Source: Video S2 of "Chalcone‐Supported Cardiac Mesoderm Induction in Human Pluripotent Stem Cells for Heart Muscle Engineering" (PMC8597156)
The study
The authors differentiate human embryonic stem cells (HES2 line carrying a ROSA26-RFP reporter) towards heart muscle cells in 2D culture, and test whether small molecules called chalcones can replace the growth factor BMP4 during the first three days (mesoderm induction).

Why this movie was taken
It shows the standard protocol with BMP4, the reference for cultures without BMP4 or with a chalcone instead. ABCF+I means activin A (9 ng/mL), BMP4 (5 ng/mL), CHIR99021 (1 µmol/L) and FGF2 (5 ng/mL), followed by the Wnt inhibitor IWP4 (5 µmol/L). The culture was filmed on day 22. It is a single field in what appears to be transmitted-light (phase-contrast type) microscopy, with no fluorescent marker shown; the colour tint is not a label. The label is present in the first frame and absent from the last. Frame interval, playback speed and scale are not stated.

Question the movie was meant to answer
What, if any, spontaneous activity does the culture show on day 22, and how is it distributed across the field?

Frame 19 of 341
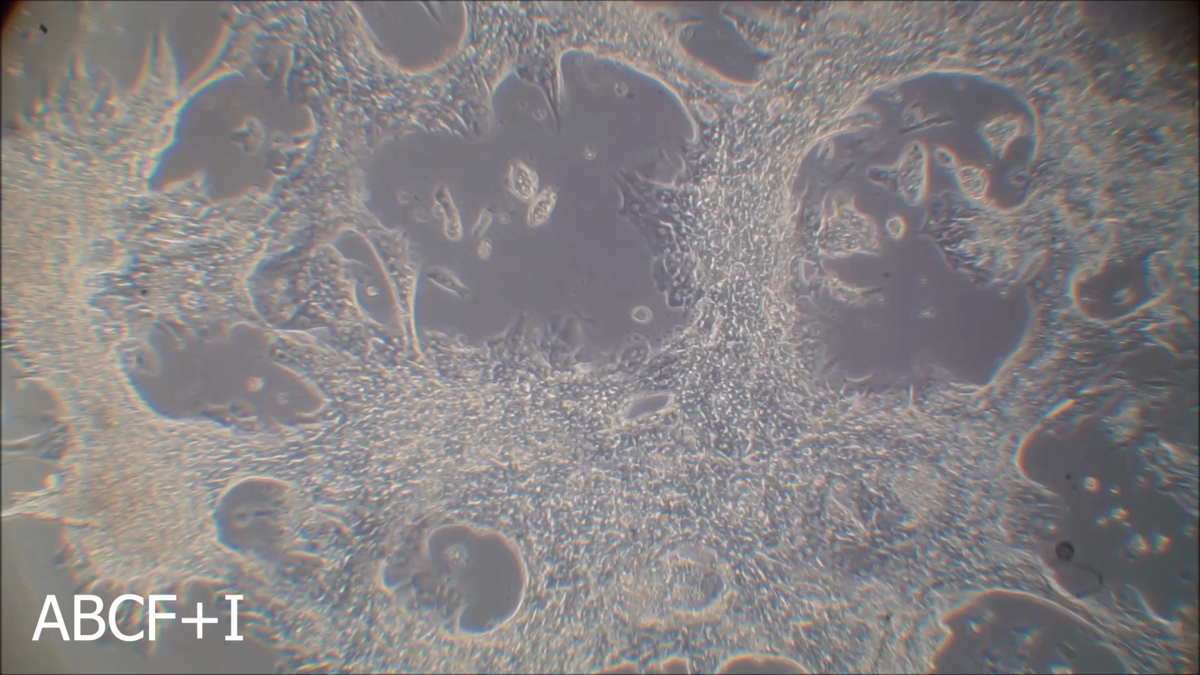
By day 22 these human embryonic stem cell derivatives have built a continuous sheet whose dense, multicellular bands join into a network around cell-poor gaps. In this protocol activin A, BMP4, CHIR99021 (which activates Wnt signalling) and FGF2 push pluripotent cells into mesoderm, and IWP4 then blocks Wnt ligand secretion, which steers that mesoderm toward heart muscle. Cardiomyocytes made this way typically beat without a nerve: immature cells depolarise on their own, through membrane currents and calcium cycling, calcium entry triggers further release from internal stores, and sarcomeres shorten. Gap junctions can pass the depolarisation on, so a connected sheet may contract as one.

Here the bands are packed with small, refractile cells, and near the field's edge many lie elongated along the band. Smooth, curved margins and thin strands spanning some gaps suggest tissue under tension, probably from cells pulling on one another and retracting from the dish. A few isolated clusters and rounded cells, some possibly dead, sit in the gaps. Without a marker, muscle cannot be told from fibroblast-like cells, and one still frame cannot show beating. The test is whether the bands shorten rhythmically, and whether separate regions do so together, which would suggest coupling.

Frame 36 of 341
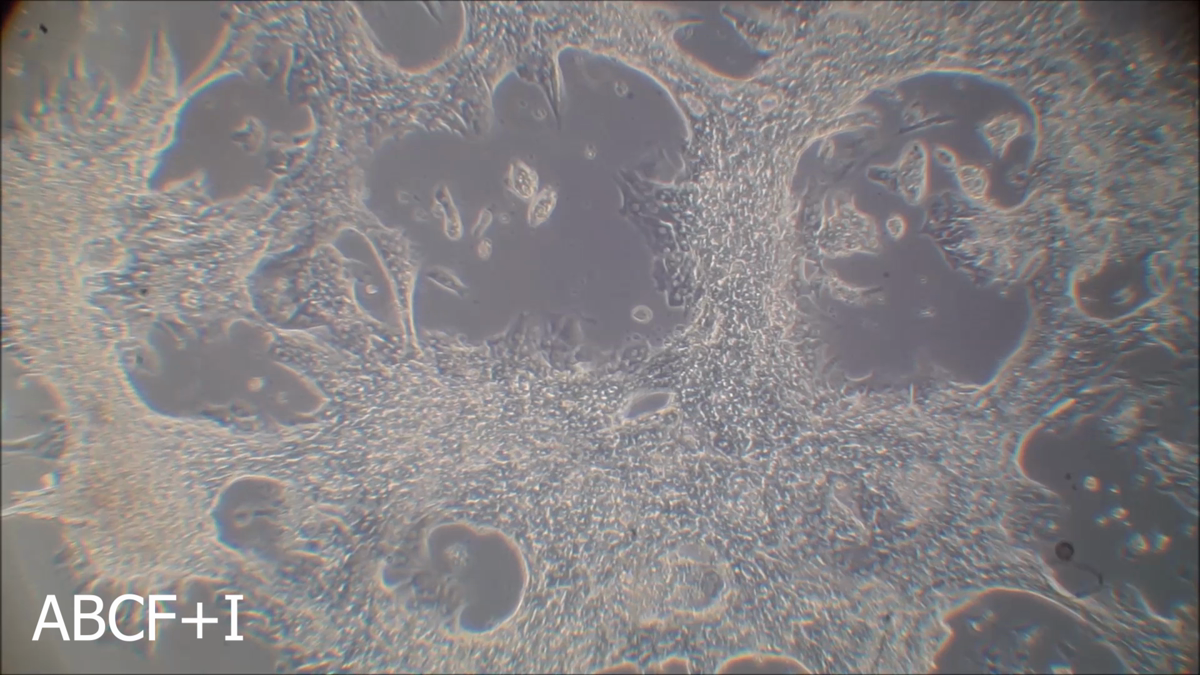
The sheet rests for most of this interval and then starts to contract at its very end. During the rest the slit below the band between the two biggest gaps stands wide open and tissue lengths hold steady. Around frame 35 the tissue beside the smaller gaps on the far side shortens abruptly, by roughly 1.6%. At the same moment the upper part of that central band lengthens by about 1%, and the shoulder of the central gap is drawn away from the band into the gap. The clusters inside the gap hold still, so the tissue itself is deforming.

Shortening in one region while a neighbour stretches is what a beating sheet should do if one part fires first. Cardiomyocytes on the far side have probably begun calcium-driven shortening, pulling on band tissue that is not yet active. The abrupt start after a quiet spell fits a contraction better than slow retraction from the dish, but one event does not show a rhythm.

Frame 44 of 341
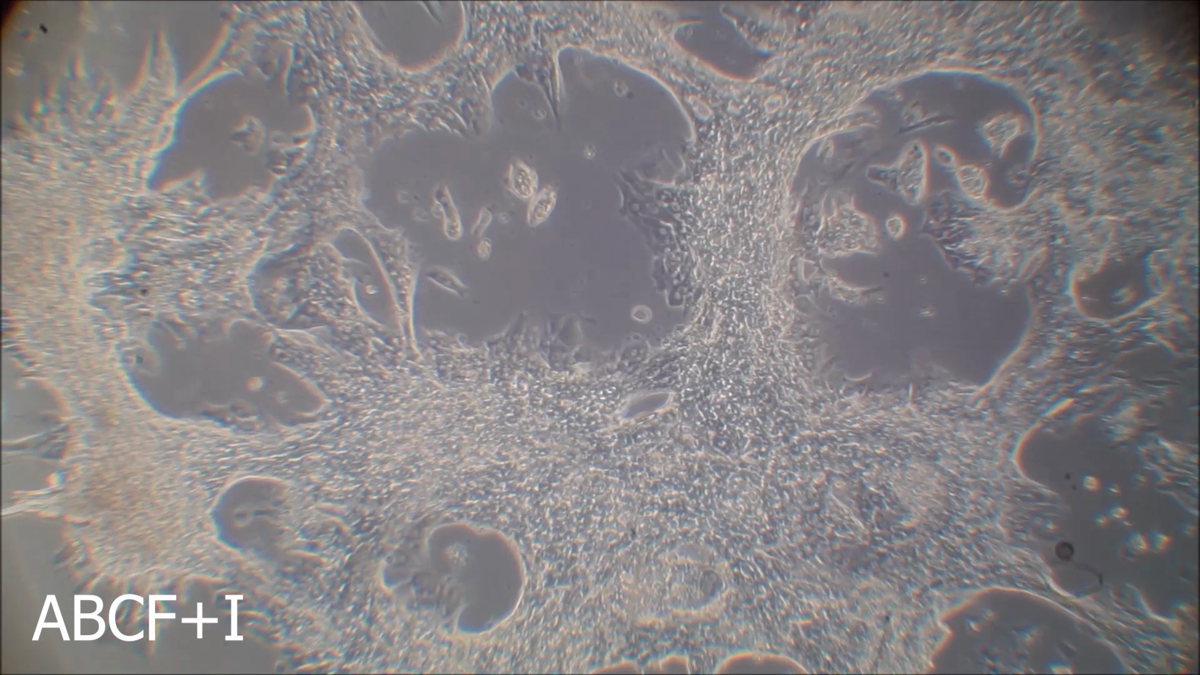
The contraction spreads from the far side into the central tissue. The band between the two biggest gaps, stretched at first, shortens past its resting length to about 1% below it, and the central sheet follows a few frames later. The slit below the band narrows as the tissue around it closes in. The shoulder of the central gap returns because the band now pulls back, so its return marks contraction arriving and not relaxation; the far-side tissue stays short throughout.

This order, far side, then band, then central sheet, fits depolarisation passing from cell to cell through gap junctions, each region shortening as its own calcium rises. Electrical coupling is inferred from the motion; voltage is not imaged. Because the first region is still shortened when the last one joins, the whole sheet ends up contracted together. A single margin is therefore a poor guide to phase: it moves toward whichever neighbour is pulling harder at that moment.

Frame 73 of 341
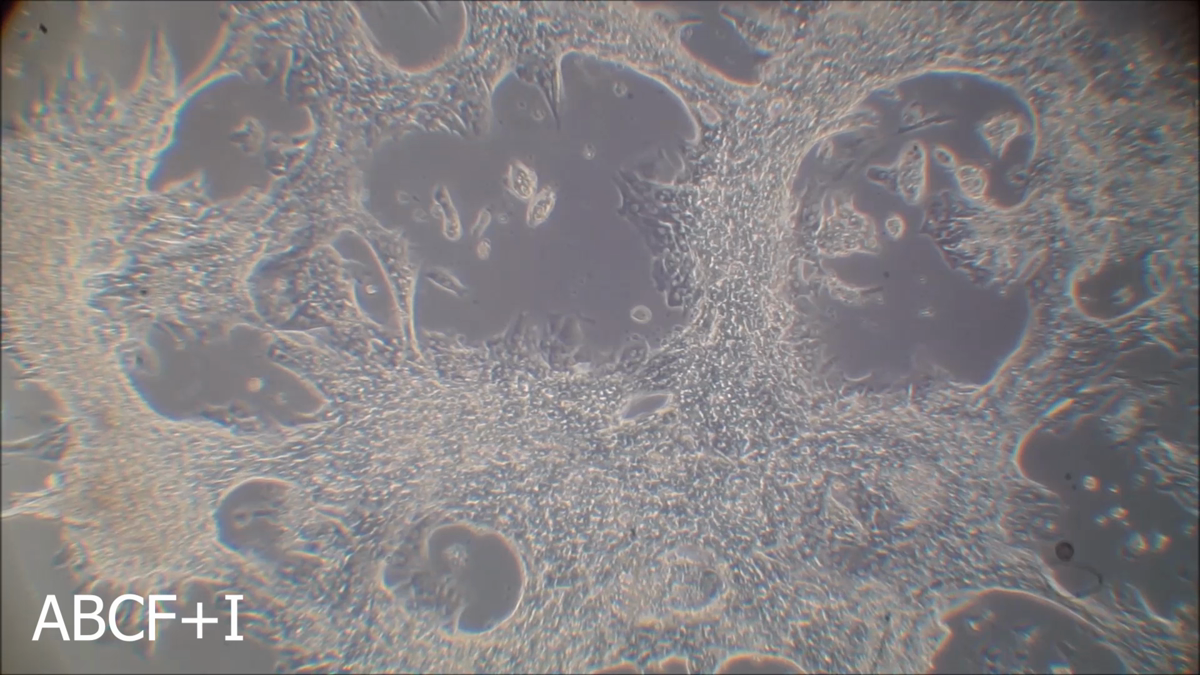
The sheet stays contracted for most of this interval, and the far side then begins to let go. For more than 20 frames the far-side tissue holds nearly 3% short and the central sheet about 1% short, with the slit narrow. Around frames 69 to 73 the far-side tissue lengthens suddenly, even beyond its resting length, while the band between the two biggest gaps shortens further, to about 2%, and the shoulder of the central gap is pulled well toward it. The clusters inside the gaps barely move.

The far-side cardiomyocytes, first to shorten, are probably first to clear their calcium. Once they stop pulling, the still-active band and central sheet win the tug-of-war and stretch them. The large inward shift of the shoulder is therefore a sign of relaxation starting elsewhere, not of a new beat. In hiPSC-derived cardiomyocyte monolayers on rigid dishes, such multiphasic local motion occurs even where the action potentials are identical (PMC9299844).

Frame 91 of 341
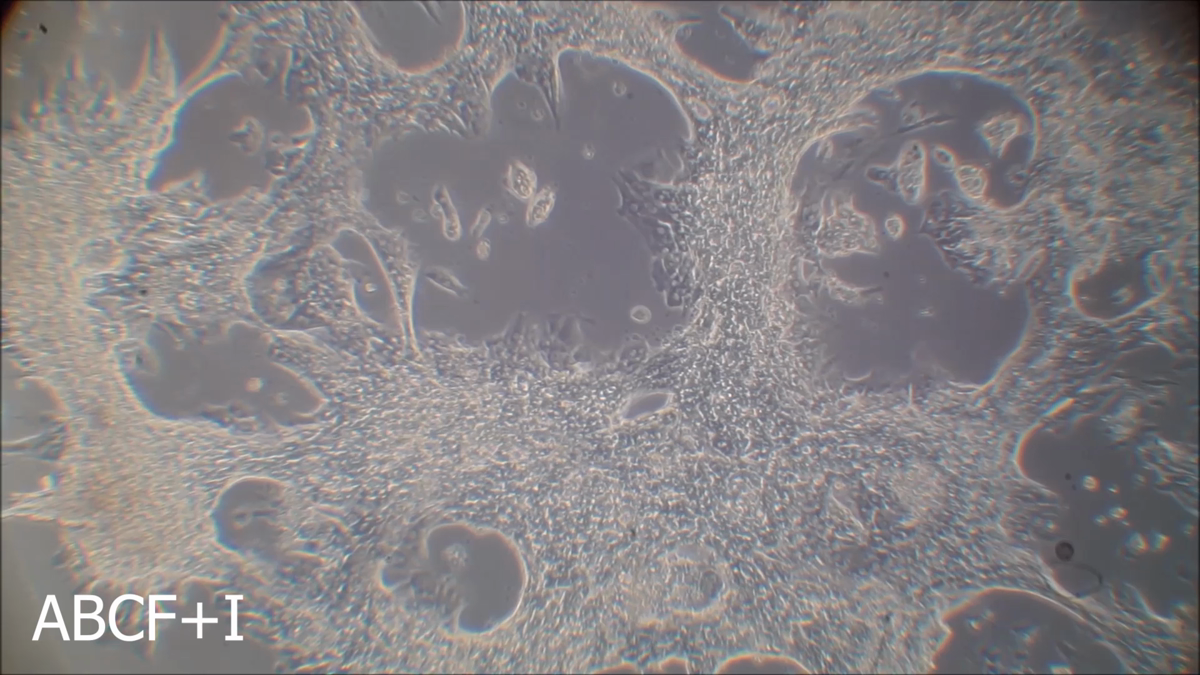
The sheet finishes relaxing and then rests. The band between the two biggest gaps and the central sheet lengthen back to their resting size by about frame 78, the slit reopens, and the shoulder of the central gap withdraws from the band. Afterward little moves, apart from the far-side tissue easing slowly to its final length.

The central cardiomyocytes have probably now cleared their calcium too, by pumping it back into the sarcoplasmic reticulum and out of the cell, so cross-bridges release and stretched neighbours recoil; calcium is not imaged. The central tissue relaxes over only a few frames, after being held short for about 30. The cycle therefore has a long contracted phase and a rest of similar or shorter length, in contrast to a brief twitch. Return to the resting shape shows the deformation is elastic and reversible.

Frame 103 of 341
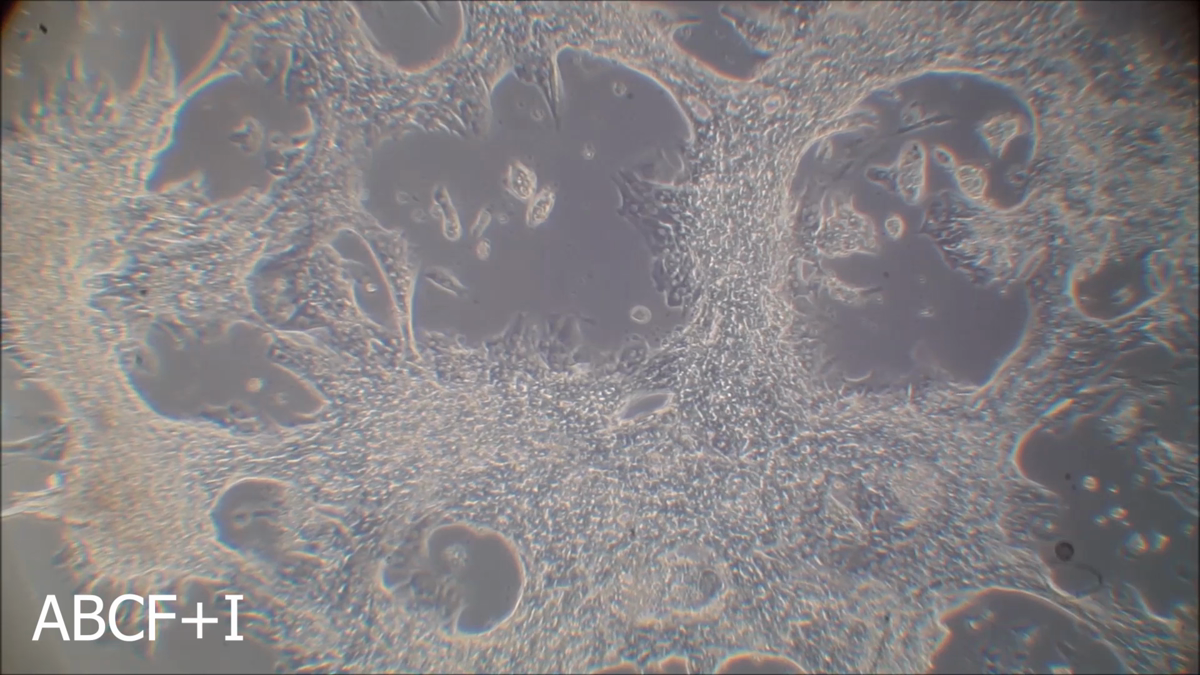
A second contraction begins and sweeps across the sheet. From about frame 93 the far-side tissue shortens abruptly, reaching about 2.5% within two or three frames, while the upper band between the two biggest gaps is first stretched and the shoulder of the central gap is drawn away from it. By frame 97 the band itself is shortening, and by frame 103 the central sheet is close to fully contracted and the slit has narrowed. The clusters inside the large gap stay fixed.

The order matches the first beat, which began about 58 frames earlier, so the same region probably fires first again. Far-side tissue is short before the centre has shortened at all, so it cannot simply be dragged by the centre. It probably contains active cardiomyocytes, although a pacemaker lying beyond the field could be driving it. The centre follows about eight to ten frames behind, as expected if excitation or force development spreads through a coupled sheet.

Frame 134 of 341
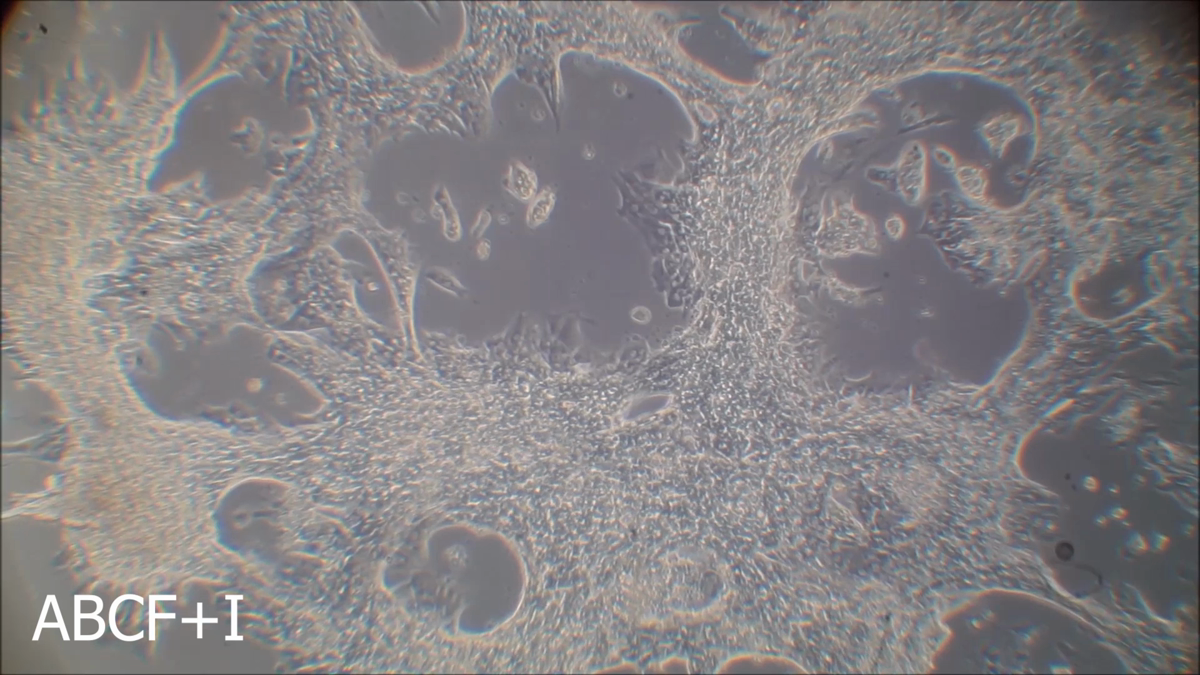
The sheet holds its contraction for most of this interval and starts to relax near the end. Until about frame 126 the far-side tissue and central sheet stay short and the slit stays narrow, so the cardiomyocytes are probably still developing force. Far-side tissue then lengthens over a few frames; the band between the two biggest gaps responds by shortening to about 2% below rest, and the shoulder of the central gap and the small gap above it are carried toward it. By frame 134 the band and central sheet are also letting go.

This repeats the pattern at frame 73, about 59 frames before. The pull near frame 103 and this movement are the start and end of one contraction, not two beats, so the cycle is close to 58 or 59 frames. Relaxation again starts on the far side, where contraction started, so the sequence of release follows the sequence of activation.

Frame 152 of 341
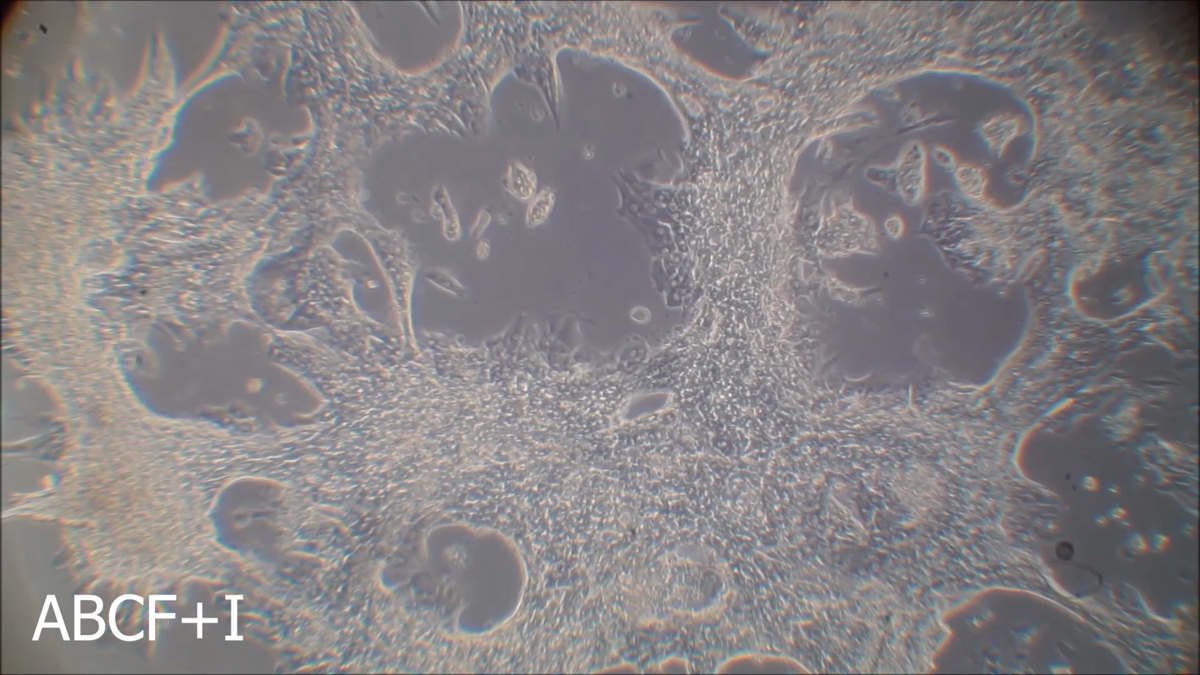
The sheet completes its relaxation, rests, and then begins another contraction in the last two frames. The band between the two biggest gaps and the central sheet recover by about frame 136, the slit reopens, and almost nothing moves until frame 150. Then the far-side tissue shortens by more than 2% at once, stretching the upper band by nearly 1% and drawing the shoulder of the central gap away from it.

The quiet stretch is probably the diastolic pause, with calcium low and the membrane drifting toward threshold somewhere in or near the far-side tissue. The new onset comes 58 frames after the previous one, so the rhythm is steady over the beats seen so far. The shoulder moves in the same general direction during late recoil and during the new onset, so only tissue length separates the two.

Most islands within the second large gap keep their shape and place, with no visible beating; they may lack contractile cells or lie outside the sheet's electrical and mechanical reach.

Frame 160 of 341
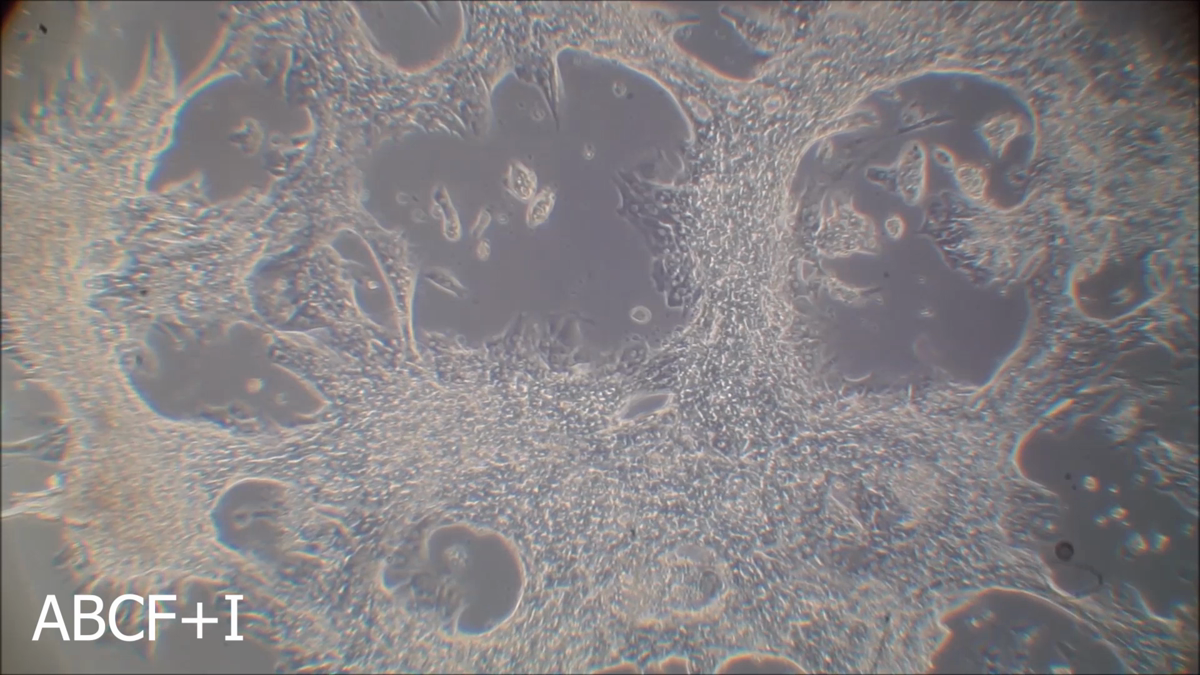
The contraction spreads from the far side through the band to the central sheet. The upper band between the two biggest gaps switches from stretched to shortened within about two frames, and by frame 160 the central sheet is about 0.8% short, with the slit below the band narrowing. The thin strand bordering the opposite side of the central gap is drawn back toward the dense central tissue. The clusters inside the gap stay put.

Cardiomyocytes in the centre are probably entering their own calcium-driven shortening, several frames after those on the far side, whose tissue remains short. The strand moved one way when the far side pulled and moves the other way now that the centre pulls, so it behaves like a passive cable between contractile regions, though it could contain contractile cells.

This is one beat in progress, following the onset at about frame 151.

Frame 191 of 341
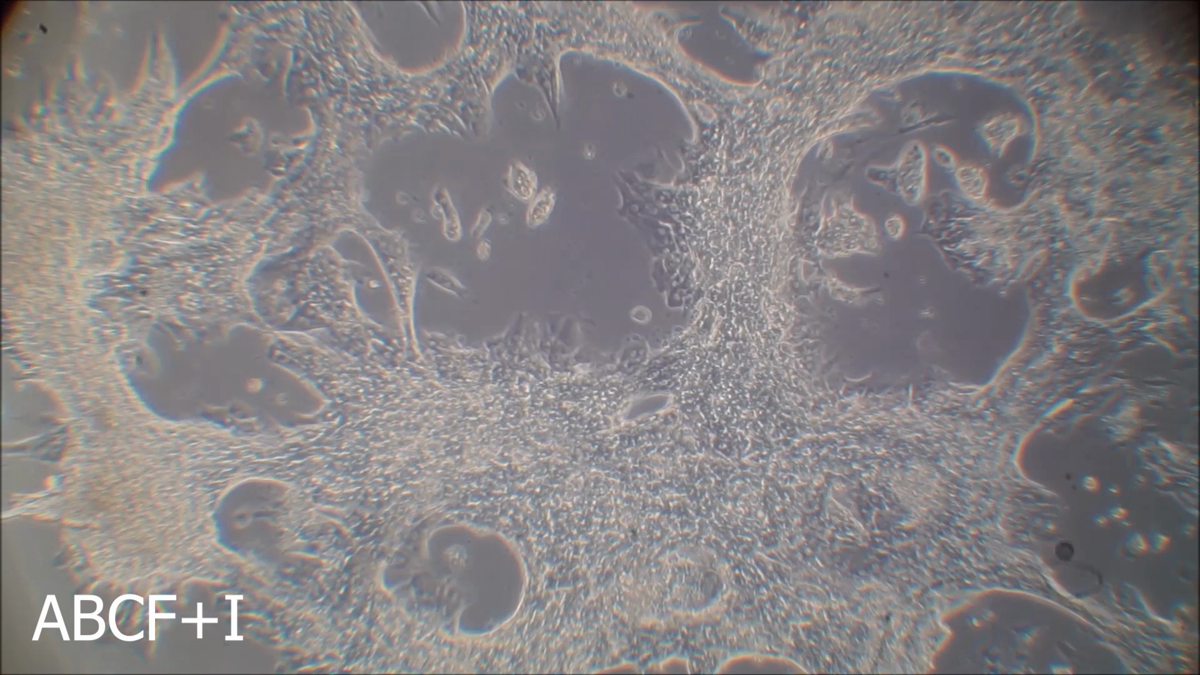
The sheet stays contracted for most of this interval and is relaxing by its end. Far-side tissue and the central sheet hold their shortened lengths until about frame 184. The far side then lets go and is briefly stretched beyond rest near frame 189, while the band between the two biggest gaps shortens to about 2% and takes the shoulder of the central gap with it. By frame 191 the band and central sheet are lengthening again. The clusters inside the central gap stay fixed.

The same release sequence was seen near frames 73 and 132 to 134, so these inward shifts of the shoulder recur every 57 to 59 frames and mark the end of each contraction. Probably the far-side cardiomyocytes clear their calcium a few frames before the central ones, leaving an imbalance that the central tissue briefly wins. The contraction itself lasts more than half the cycle, which is long compared with the rest.

